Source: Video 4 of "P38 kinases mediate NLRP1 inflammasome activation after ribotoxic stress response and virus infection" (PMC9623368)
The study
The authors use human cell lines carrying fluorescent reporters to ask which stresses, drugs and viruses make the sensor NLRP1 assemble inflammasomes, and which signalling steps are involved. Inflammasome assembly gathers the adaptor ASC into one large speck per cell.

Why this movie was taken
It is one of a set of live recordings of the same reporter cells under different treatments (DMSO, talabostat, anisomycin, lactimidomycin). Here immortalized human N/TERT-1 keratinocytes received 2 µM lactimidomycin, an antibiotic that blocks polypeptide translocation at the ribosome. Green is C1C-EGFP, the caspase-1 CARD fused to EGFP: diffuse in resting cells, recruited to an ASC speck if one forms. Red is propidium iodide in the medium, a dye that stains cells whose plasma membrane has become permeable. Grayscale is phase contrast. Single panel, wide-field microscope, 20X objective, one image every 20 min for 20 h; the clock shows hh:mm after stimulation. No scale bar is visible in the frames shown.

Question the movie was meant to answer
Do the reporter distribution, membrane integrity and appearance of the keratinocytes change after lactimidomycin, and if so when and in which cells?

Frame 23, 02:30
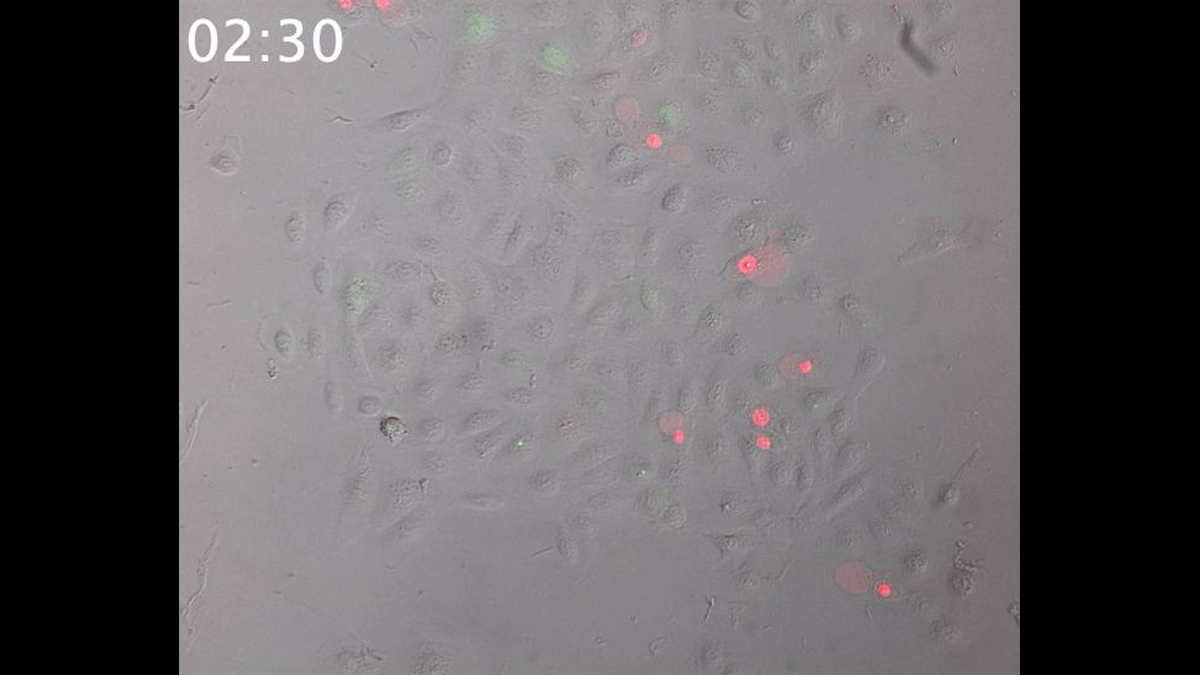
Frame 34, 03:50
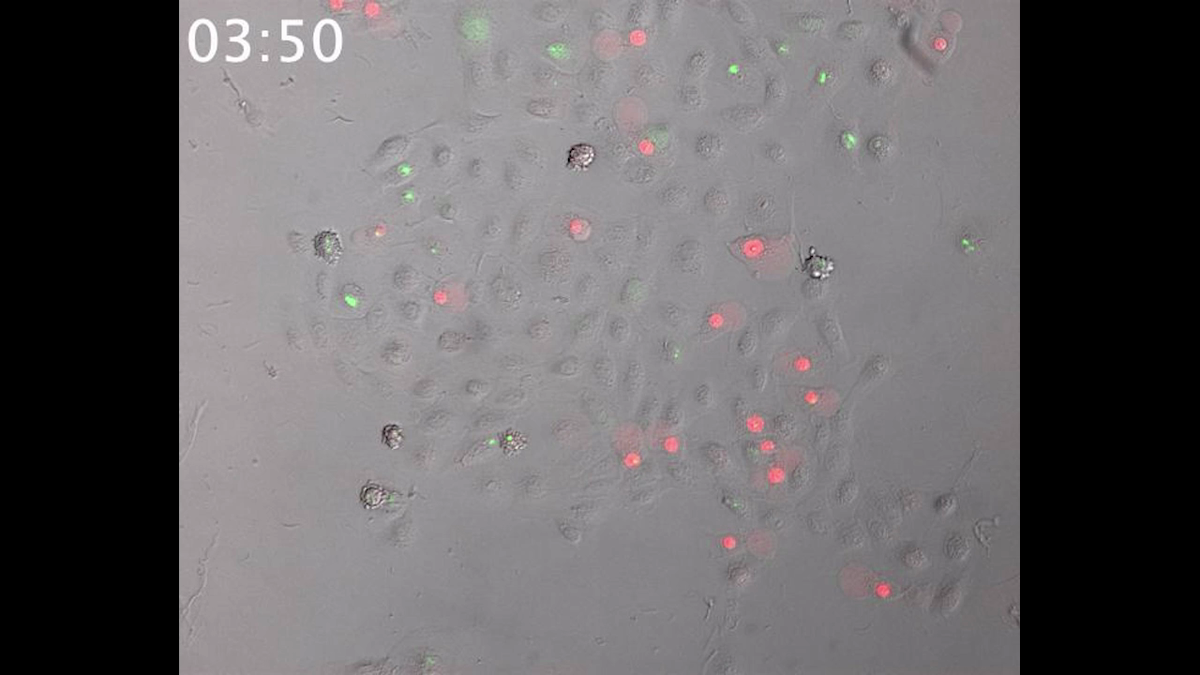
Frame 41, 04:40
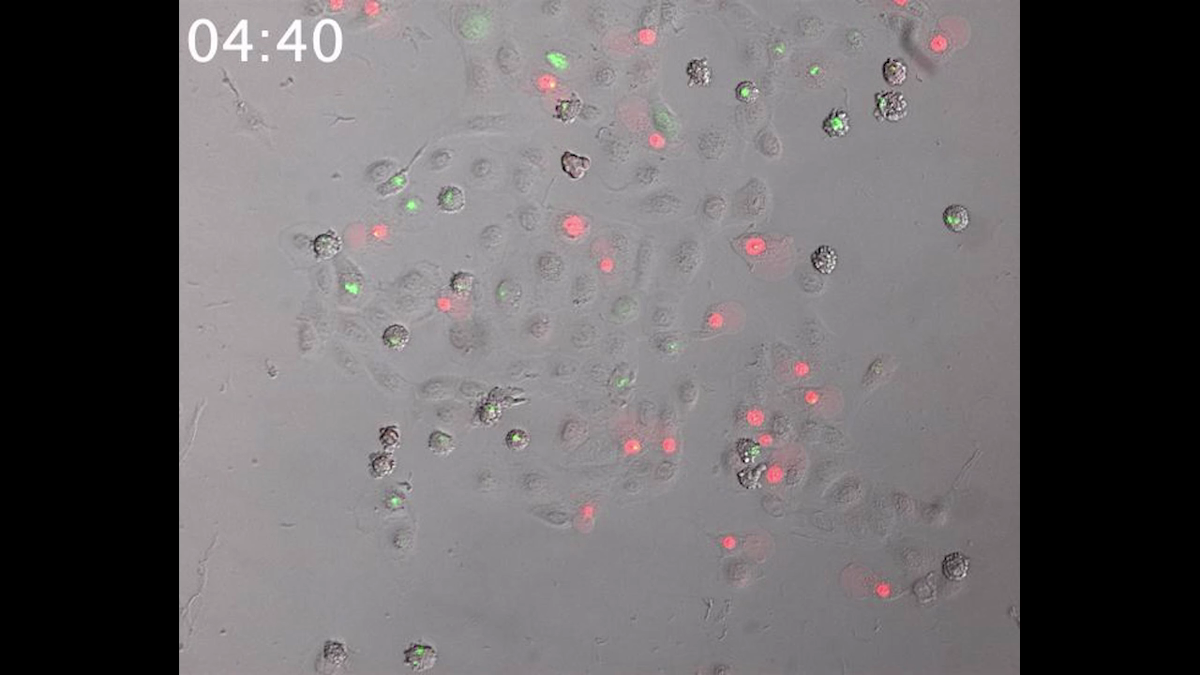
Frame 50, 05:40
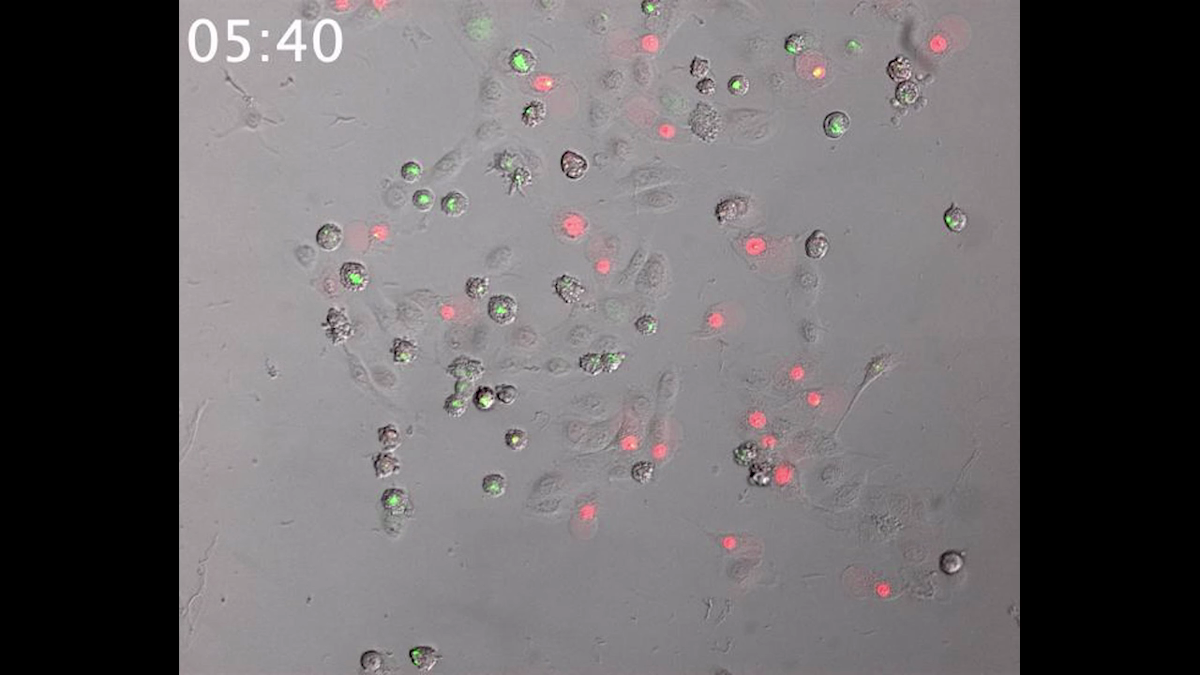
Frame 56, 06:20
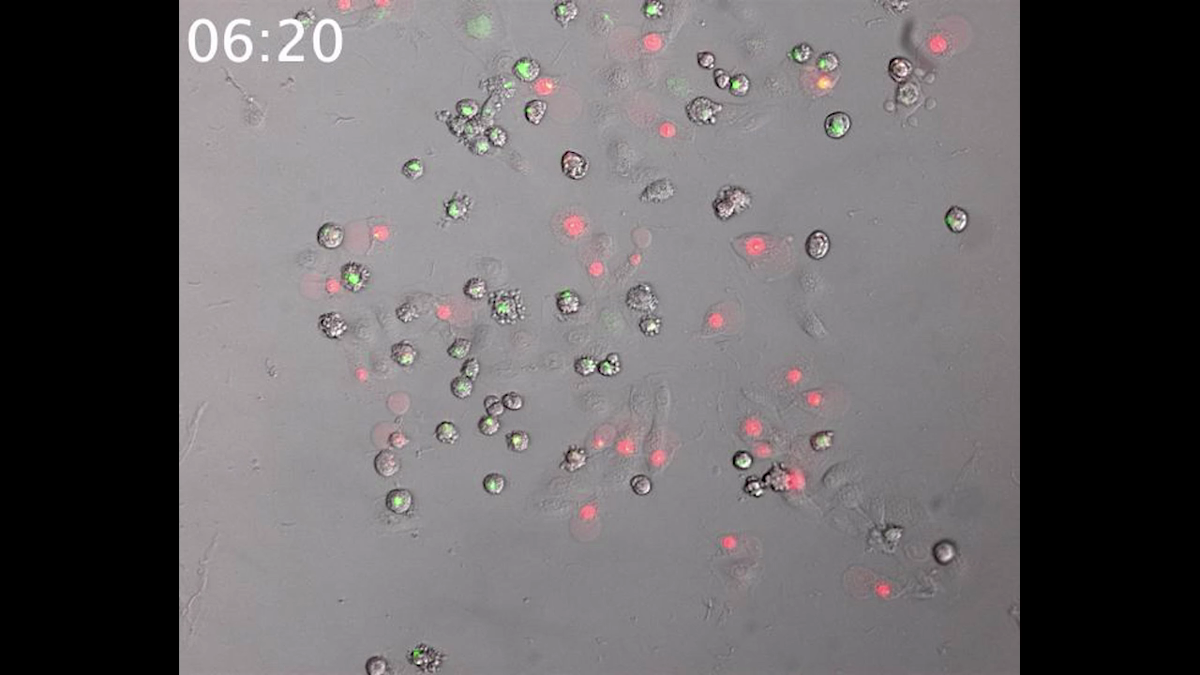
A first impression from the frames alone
Focus formation is more often linked to contraction than to prompt lysis. Seen and counted in the notes: only about five of 24 cells lysed by 06:30 showed a focus, whereas many bright focus-bearing cells rounded and kept dye out for hours. Established: pyroptosis should follow caspase-1 docking on ASC. Inference: the reporter's own CARD may occupy docking sites and divert ASC toward caspase-8, so the probe could choose the fate it reports. A separate ribotoxic apoptosis that merely coincides is equally open. Dim cells whose foci cannot be seen bias the comparison.

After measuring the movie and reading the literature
Cells with glowing reporter spots mostly shrink
In skin cells poisoned with lactimidomycin, only 5 of 23 cells that burst showed a green inflammasome spot beforehand while 30 of 47 shrunken cells were green, but most of that gap fades when cells are compared in the same shape and at the same time, so the idea that the reporter changes how cells die is untested.

The tests that would settle this cannot be run on these movies: expression-sorted cells, reporter-free cells stained for ASC, and caspase-1 or caspase-8 inhibition. The one missing test that could be run, matching for time, came out against a reporter effect.

What is seen is clear. On lactimidomycin some keratinocytes stay spread, balloon and take up propidium from about 01:20. Later, mainly from about 03:00, others contract into rough balls and exclude dye for hours. By 06:30, 5 of 23 flat-lysing cells had shown a green focus, against 30 of 47 contracted detections that were green (p=0.0019). The first reader's count holds.

Two biases account for much of the gap. Contraction packs dim reporter into a small area; scored while flat, the counts are about 21 of 46 versus 5 of 23 (p=0.07), and a cruder automatic measure shows no difference. Lysis also comes early, when few cells are visibly green. Restricted to the same period, 5 of 16 lysers versus 21 of 46 contractors are green (p=0.39). Early lysers are no darker than the population: 3 of 15 green versus 13 of roughly 120 cells.

Anisomycin is more suggestive. While flat, 24 of 40 contracting versus 7 of 39 lysing cells were green (p=0.0002), and green cells lysed at a median 05:00 against 02:50 for dark ones. Only 1 of 30 early lysers was green where about 6 are expected. But time-matched it is 6 of 16 versus 24 of 40 (p=0.15). The single persistent talabostat focus cell lysed flat, and about 16 of 47 contracted lactimidomycin cells are dark. Focus brightness (p=0.10) and lysis time (p=0.35) do not separate the lactimidomycin groups.

The paper's bulk data make lactimidomycin death, including caspase-3 and PARP cleavage, largely NLRP1-dependent, unlike anisomycin. That argues against a purely coincident apoptosis under lactimidomycin, but says nothing about the probe. Reporter cells still secrete caspase-1-dependent IL-1beta.

The nearest paper opened, on gasdermin D nanobodies, shows speck cells turning apoptotic with the same reporter family, but only when gasdermin D is blocked. Only the per-cell counts remain new. Verdict: observation confirmed; its cause undetermined, with timing and detection bias the likeliest explanation and reporter diversion possible; caspase-8 is untested.

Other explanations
(a) The reporter's CARD delays pyroptosis and diverts cells to contraction, about 25%. FOR: anisomycin dark cells lyse 2 h earlier than green ones (p=0.0016), 1/30 early lysers green; the CARD-only protein CARD16, nearly identical to the caspase-1 CARD, binds ASC specks and inhibits IL-1beta maturation. AGAINST: time-matched comparisons not significant; about 16 of 47 contracted lactimidomycin cells are dark; 1/1 talabostat focus cell lysed; wild-type reporter cells still secrete caspase-1-dependent IL-1beta (Fig. 2 K); an NLRP1b model puts the caspase-1 threshold for the switch below about 3%.
(b) Coincident ribotoxic apoptosis, independent of the speck, about 10% for lactimidomycin, more for anisomycin. FOR: anisomycin cleaves caspase-3/PARP and kills without NLRP1; dark cells contract. AGAINST: for lactimidomycin caspase-3/PARP cleavage is not visible and LDH is near baseline in the NLRP1 knockout. Bulk, 20 h, not the contracted cells themselves.
(c) Naturally low caspase-1 or gasdermin D in some cells, about 5%. FOR: gasdermin D blockade makes speck cells apoptotic. AGAINST: predicts no link to reporter level. Not measured here.

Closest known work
Nearest: PMC11427689 (opened, passages). Same: C1C reporters; speck-bearing cells become apoptotic and exclude dye. Differs: this needed gasdermin D nanobodies; control cells with the reporter lysed normally, which speaks against a strong reporter effect; apoptosis mainly caspase-1-dependent, residual ASC-caspase-8.
PMC9343085 (opened, passages): lowering caspase-1 switches NLRP1b death to ASC-caspase-8 apoptosis, only at very low levels. Differs: RAW-asc macrophages, no reporter.
PMC7555848 (opened, passages): review; CARD16 as natural CARD decoy. No single-cell fate.
PMC10318405 (opened, passages): caspase-1 CARD-EGFP recruited to ASC oligomers; no fate effect in passages read.
PMC5830643 (abstract only): ASC/caspase-8 apoptosis in caspase-1-deficient macrophages.
Left as new: only the per-cell count of visible reporter against lysis or contraction in these two keratinocyte movies. No paper found tests reporter level against death mode (searches 20-22, 31, 37, 38; abstracts only).

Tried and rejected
The claim that reporter-visible cells are spared lysis in lactimidomycin: dropped after matching for shape and time (p=0.39) and base rate (3/15 versus about 11%), a check. EGFP at 00:00 per cell: not traceable, cells move and few are visibly green. Automatic pre-event windows: lose moving cells and admit neighbours, and gave no difference in lactimidomycin; eye scoring was unblinded and somewhat approximate. Area-based background of green sites (4% and 6%) was too crude; the automatic phase-object count (176 and 170) includes debris and clock text, so about 120 cells is a visual estimate. DMSO and talabostat short focus tracks were mostly diffuse bright or rounded living cells.

